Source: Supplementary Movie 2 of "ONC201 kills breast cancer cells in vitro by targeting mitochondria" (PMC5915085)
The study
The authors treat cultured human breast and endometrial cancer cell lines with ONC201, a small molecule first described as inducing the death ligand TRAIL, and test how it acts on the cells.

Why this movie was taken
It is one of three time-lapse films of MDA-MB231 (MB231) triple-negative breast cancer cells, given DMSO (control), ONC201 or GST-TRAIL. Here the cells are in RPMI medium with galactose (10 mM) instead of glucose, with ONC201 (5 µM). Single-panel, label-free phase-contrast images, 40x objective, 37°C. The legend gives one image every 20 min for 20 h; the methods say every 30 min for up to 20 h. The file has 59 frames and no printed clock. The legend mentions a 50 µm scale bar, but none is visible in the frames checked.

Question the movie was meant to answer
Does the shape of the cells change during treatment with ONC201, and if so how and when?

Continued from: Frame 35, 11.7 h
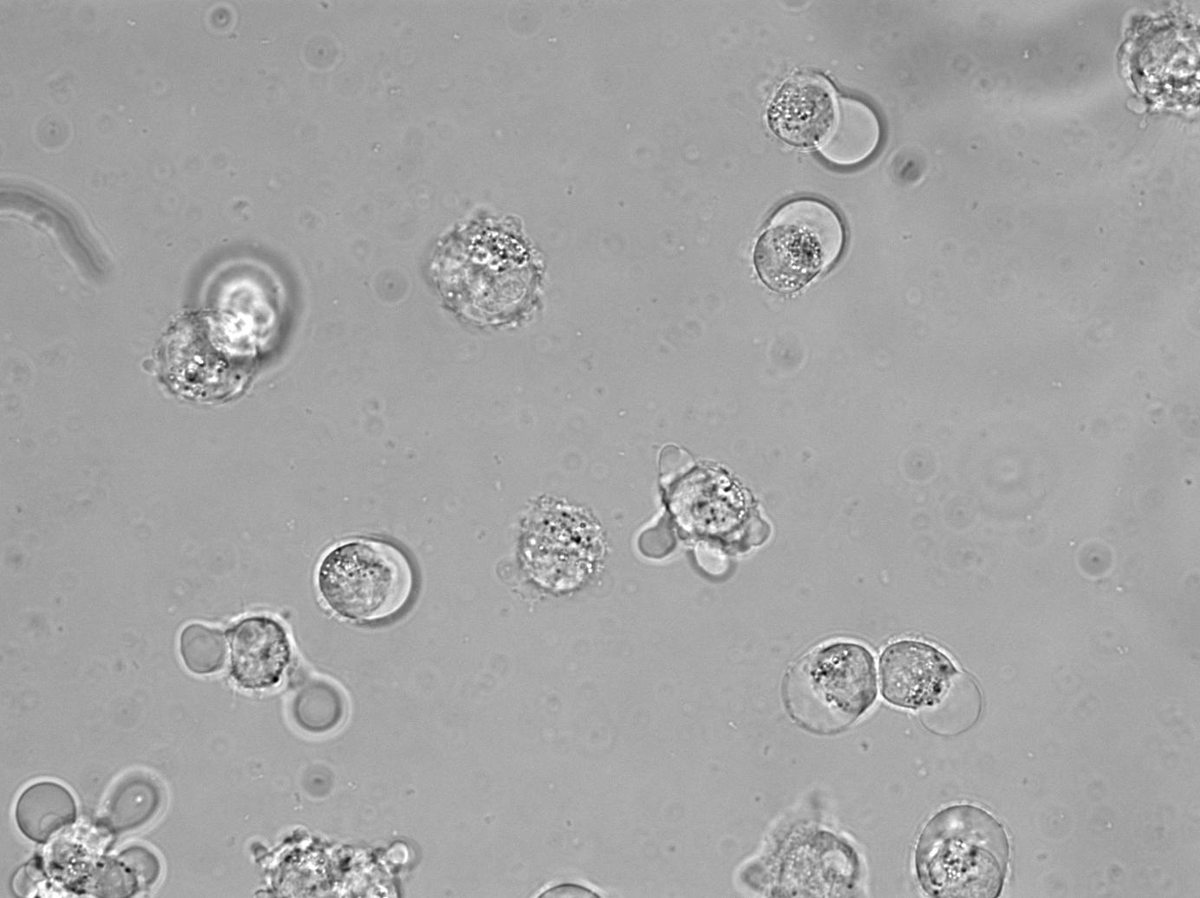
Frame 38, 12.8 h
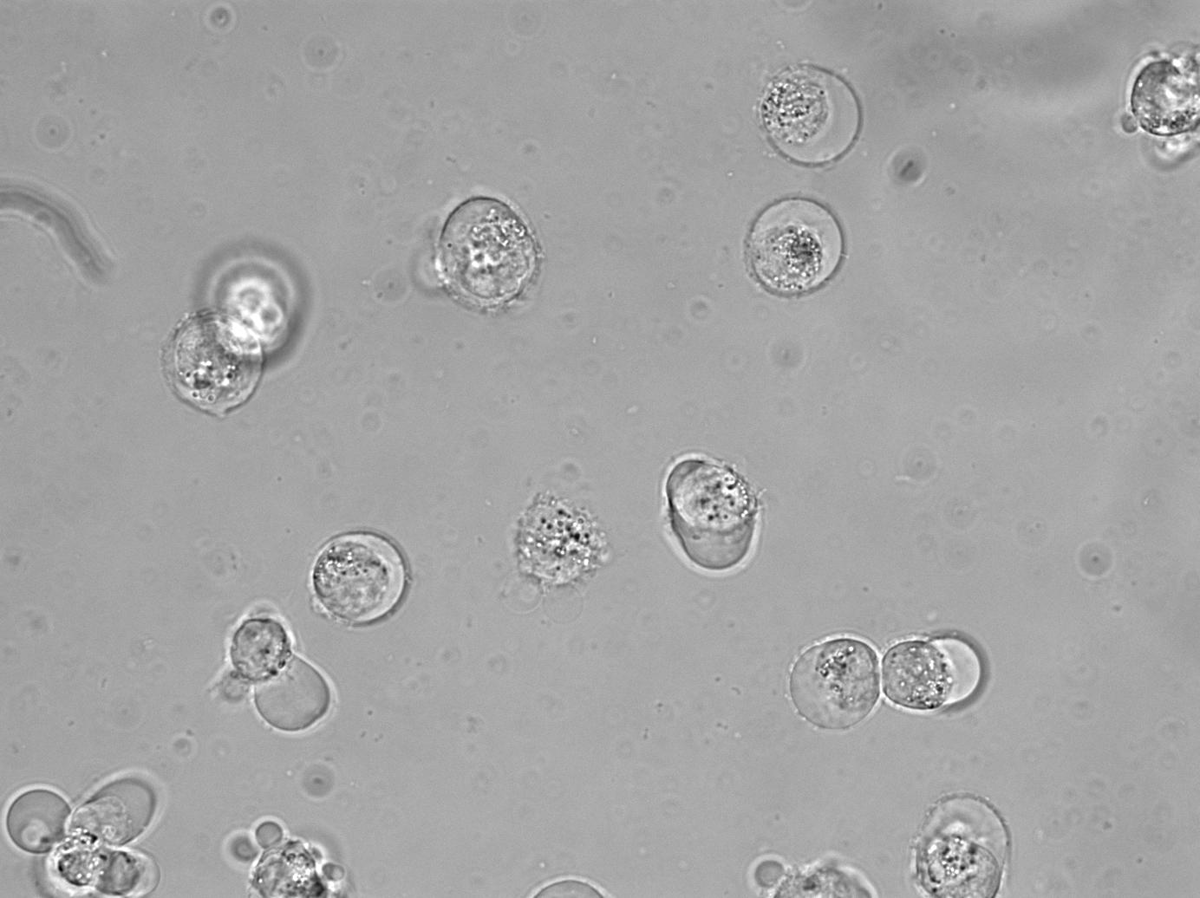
The dying cells now move from active blebbing to rounded, passive swelling. The sphere-bearing cell, ringed by blebs at 11.4 h, has a nearly smooth margin by 12.4 h, and the central pair's right cell merges its separate bulges into one continuous envelope. Myosin-driven bleb cycling is probably failing as ATP falls or the cortex is degraded, letting membrane tension round the surface.

The uppermost cell's bulge turns pale and thin-rimmed by 12.1 h and stays so while it widens around the granular body, and by 12.8 h the clear envelope almost surrounds it. Lasting paleness together with growth is better evidence of water entry or leakage than paleness alone. By contrast, the lower-right pair's right bulge is strongly refractile again at 12.1 h, so it has kept its contents.

The former spindle loses one bulb within one interval while the other enlarges, probably by drawing cytoplasm through the body, though rupture is possible. The central pair's left member remains ragged with faint, thin-walled vesicles, supporting earlier rupture. No cell respreads.

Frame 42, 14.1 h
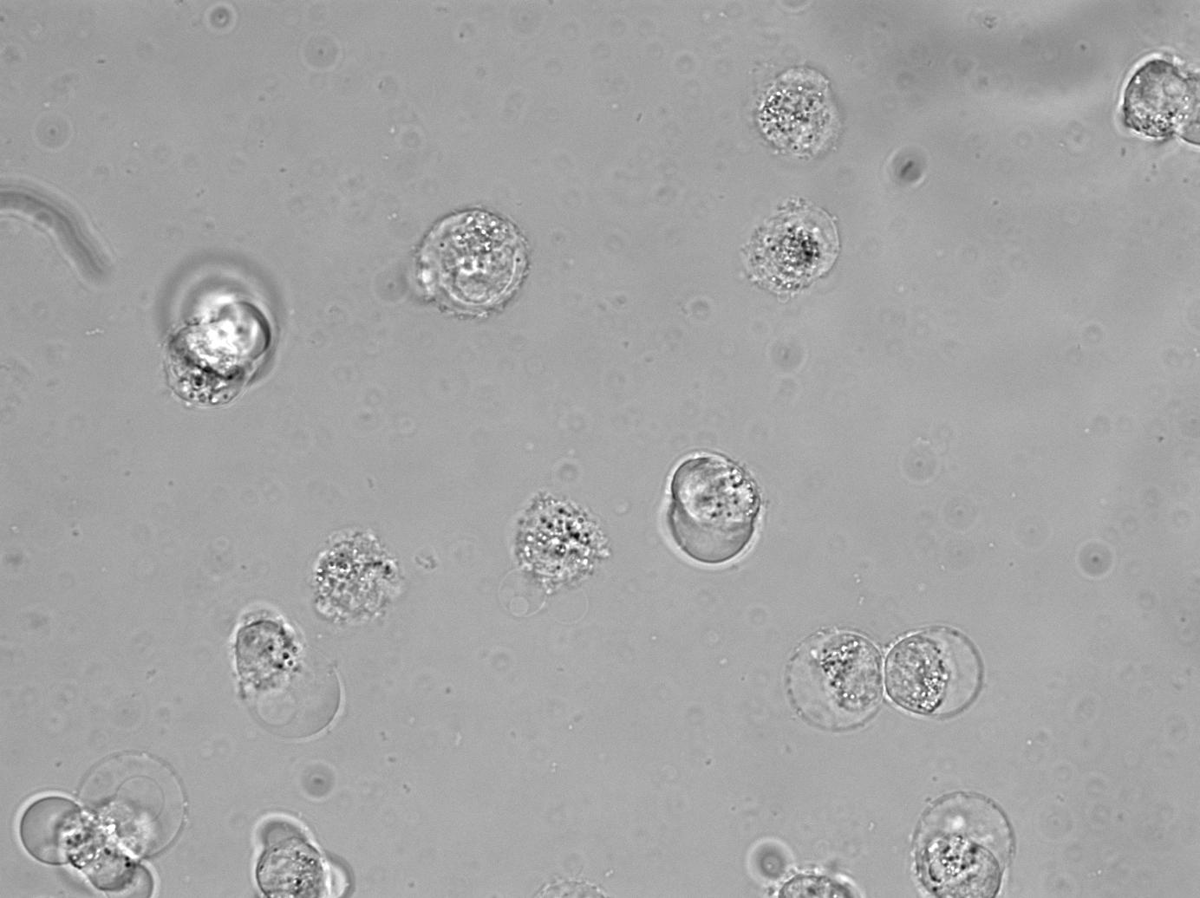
Membrane failure now spreads through the population: several cells lose their smooth envelopes and persist as ragged, granular remains. The second upper-right sphere goes first, by 13.1 h; the uppermost follows by 13.4 h. The smooth cell between the former spindle and the ragged central-pair cell is intact at 13.1 h but ragged at 13.4 h. Rupture therefore takes no more than one interval, after hours of ballooning. This supports water entry into the uppermost cell's bulge and earlier bursting in the central pair.

Elsewhere, membranes seem to leak before they tear. One lower-left bulge turns pale as it swells from roughly one to one and a half granular-body widths, while the lower-right pair and the former spindle's bulb fade inside a thin rim, probably as cytoplasm is diluted or lost. The central pair's right cell keeps its dense bulge, so integrity still varies.

Ballooning followed by rupture resembles oncosis, the sodium and water entry that ends necrosis in ATP-depleted cells (PMC3513597). Few separate apoptotic bodies form, but secondary necrosis after apoptosis remains possible, since ONC201 activated caspase-3 in this line in other work (PMC5400611). NINJ1 may carry out the rupture in either case.

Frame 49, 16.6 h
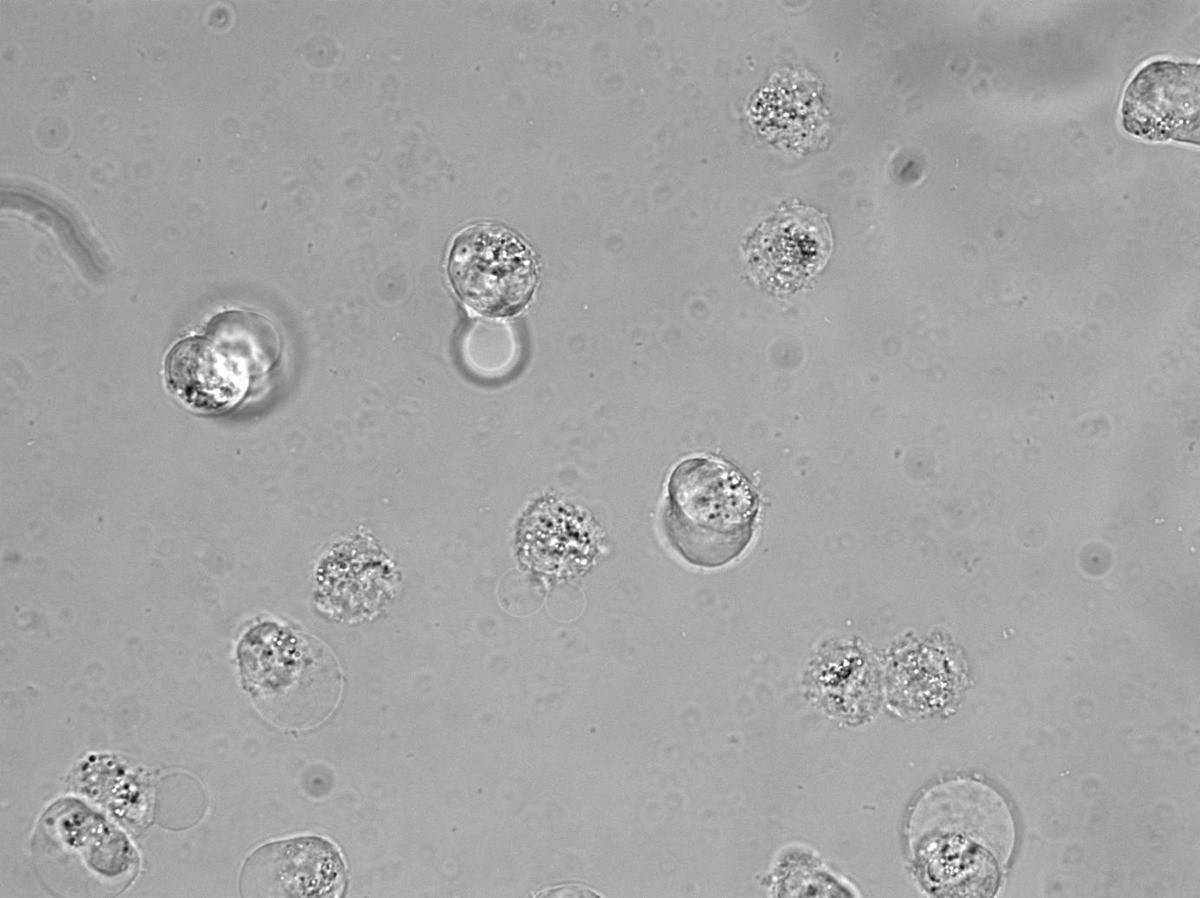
Membrane rupture claims more cells, while the sphere-bearing cell still has an active cortex. Both lower-right partners, pale and thin-rimmed at 14.1 h, become ragged, granular remains by 14.5 h. The most swollen lower-left cell follows by 14.8 h, leaving a thin-walled vesicle. This supports swelling and leakage before rupture. The neighbour's dense bulge turns pale by 15.9 h, and the former spindle's fades further, so these cells may be next.

The sphere-bearing cell instead forms a new bleb by 15.2 h, becomes lobed by 15.9 h, then shrinks to a smooth sphere with one large bulge on a narrow neck by 16.6 h. Residual actomyosin contraction probably squeezes cytoplasm through a weak cortical site, so my 12.8 h view of passive swelling was premature for this cell.

The central pair's right cell keeps its dense bulge more than 7 h after blebbing began, so the delay to rupture varies widely. Ruptured cells stay nearly unchanged, and none respreads.

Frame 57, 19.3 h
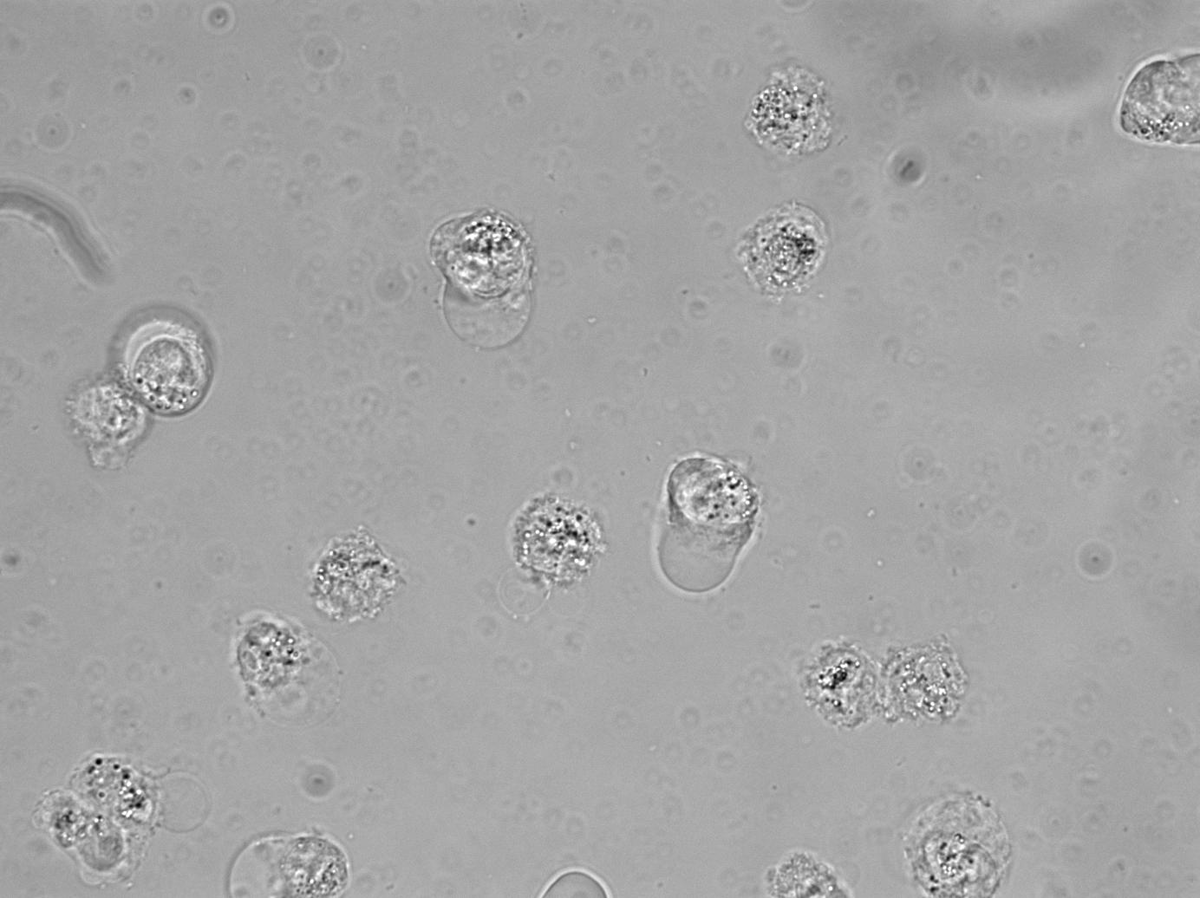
Rupture now dominates the late phase: cells that leaked and swelled for hours finally lose their envelopes. The lower-left neighbour with the pale bulge is still enclosed at 16.9 h and ragged by 17.2 h. The swollen cell at the lower right edge, one of the first two to bleb, widens its thin envelope by about a fifth between 14.1 and 17.9 h and is a granular remnant by 18.3 h. This strengthens the sequence of swelling, leakage and rupture. The former spindle differs: its pale bulb keeps a complete thin rim until about 18 h, then the outline only becomes faint and patchy, which suggests slow emptying rather than a burst.

The sphere-bearing cell pushes out one more bleb by 16.9 h, so its cortex was probably still contracting. By 17.6 h that bleb has grown. The older bulge is thin-rimmed from 17.2 h, remains so, and widens by about a quarter by 19.3 h, probably as water enters through a leaking membrane.

In the detached left pair, one ragged, probably ruptured partner slides out by 17.6 h while the other stays smooth. The central pair's right cell elongates its intact bulge about 10 h after blebbing began. No cell respreads, so the shape loss appears irreversible here, though rupture timing still varies.

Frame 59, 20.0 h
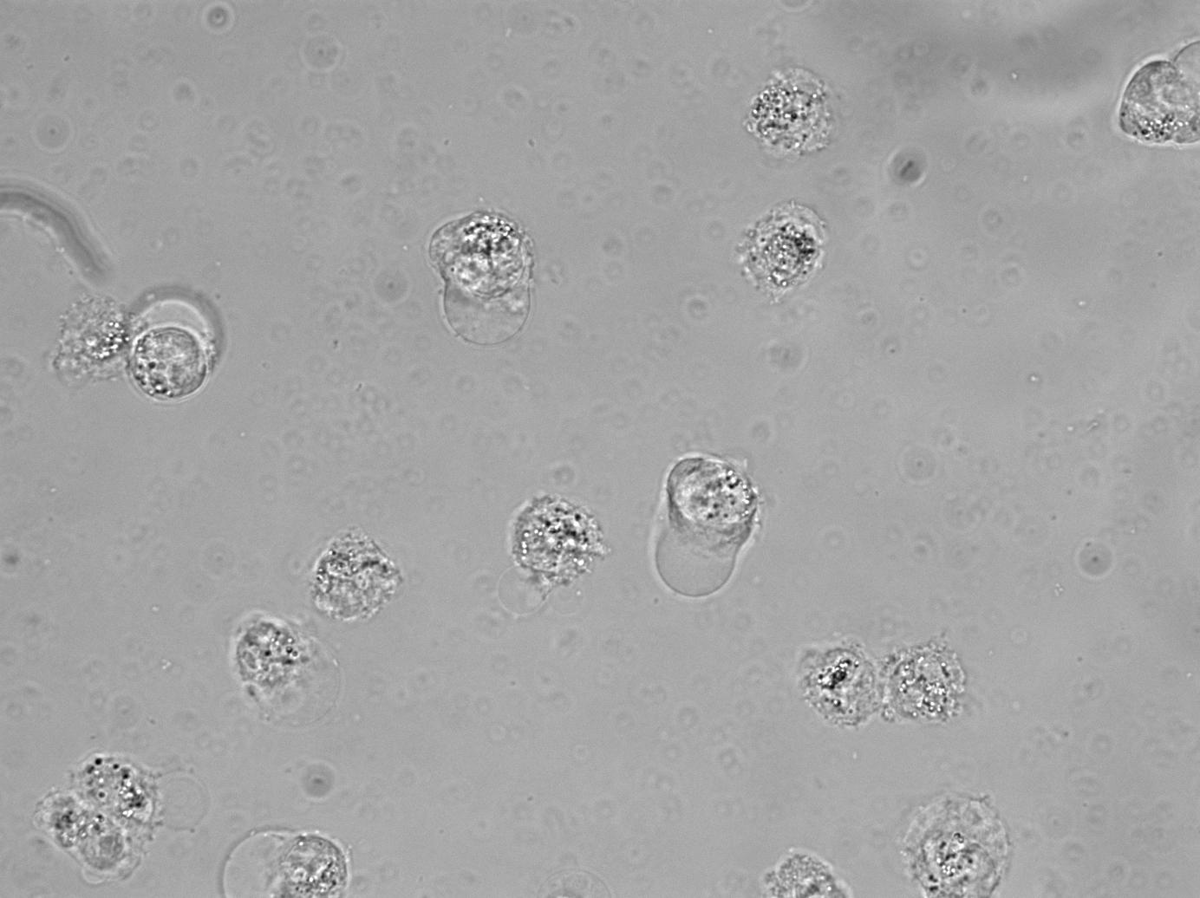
The last intact cells are still losing membrane integrity at 20 h, one at a time. A smooth bulge at the lower edge, belonging to a cell mostly out of view, keeps its sharp, bright rim through 19.7 h and is a faint, thin-walled ghost by 20.0 h. Its cytoplasm has probably leaked out through a sudden membrane failure, as in earlier ruptures. A pale bulge appears on the upper-right edge cell by 19.7 h and is larger at 20.0 h, probably late swelling or a new bleb, although rolling could also expose it.

The detached left pair rotates while staying in contact. The smooth partner's clear crescent shifts and widens around its compact body, which could be rolling rather than active contraction. The central pair's right cell keeps its dense bulge about 11 h after blebbing began, and the ruptured cells barely change.

No cell respreads by 20 h, so the shape loss is lasting within this movie. In the paper's DMSO film many cells are still attached and crawling at the same time, with only a minority blebbed or ballooned, which supports a drug effect. Linking it to impaired respiration still requires energy and death markers.

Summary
MDA-MB231 cells crawl with actin lamellipodia, integrin adhesions and myosin pulling, all of which use ATP. In galactose, that ATP should come mainly from respiration, which ONC201 is known from other work to impair. For about 7 h the cells still spread, exchange neighbours and crawl, and one divides (1.7-2.8 h), so any energy deficit was not yet limiting. From 7.2-7.6 h, cells one after another pull in their margins, round up and bleb, often within one frame interval. The left, central and lower-right groups follow by about 10 h, the lower-left group from 10.3 h, and the last two spread cells in full view by 11.4 h; one of these is a former left-group cell that had crawled away. Many small blebs then give way to a few large, organelle-poor balloons. From 11.7 h these widen, turn pale and burst, leaving ragged, granular remains. Contraction followed by ballooning and rupture fits death with water entry (oncosis-like), either from energy failure or as secondary necrosis after apoptosis; no marker identifies the pathway. No cell respreads by 20 h.

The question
Yes, cell shape changes drastically. Flat, scalloped cells (0.0 h) become compact, blebbing bodies between about 7.2 and 11.4 h (8.3 and 10.3 h show the transition), then ballooned spheres (11.7 h) and mostly ragged remnants, with some intact cells (20.0 h). The paper's other two films support a drug effect and this film's identity. In the DMSO film cells keep dividing and crawling, and many are still spread at 20 h, although from about 10 h a minority also bleb or balloon, so some death comes from the conditions or imaging. In the GST-TRAIL film two cells are already blebbing in the first frame, most contract within about 4 h, and they stay as clusters of many small blebs, unlike the balloons here; that film used glucose, so the comparison is not perfect. The movie clearly answers how and when shape changes. It does not show why, and drug exposure before the first frame is unknown. Times count from the first frame.

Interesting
1. The two daughters born by 2.4 h die at different times: the lower one contracts at 10.3 h with its neighbours, its long-process sister at 11.0 h. Across the 18 cells timed, two onsets differ by about 1.5 h on average, and about a third of pairs are as close as the sisters, so this pair gives no sign of inherited timing. Confidence is low: one pair. Lineage tracking of many sister and neighbour pairs, with ATP and caspase reporters, would test it.

2. Blebs resolve into one or a few organelle-poor balloons, with few separate apoptotic bodies (10.3 h). Cytoplasm may flow or water enter where membrane leaves the cortex, while contracted cortex holds organelles back. The pattern is clear, its mechanism uncertain. Actin, membrane and volume reporters, with ROCK or caspase inhibition, could separate contraction from osmotic swelling.

3. Time from blebbing to apparent rupture varies, from about 3 h in the central pair's left cell to more than 11 h in its partner. The lower-right edge cell, one of the first to bleb, keeps its balloon for about 11 h (to 18.3 h). Rupture may be controlled separately from contraction, perhaps by NINJ1 or ATP reserve. The variation is fairly certain, the cause a guess. Permeability dye, an ATP sensor and NINJ1 knockout would help.

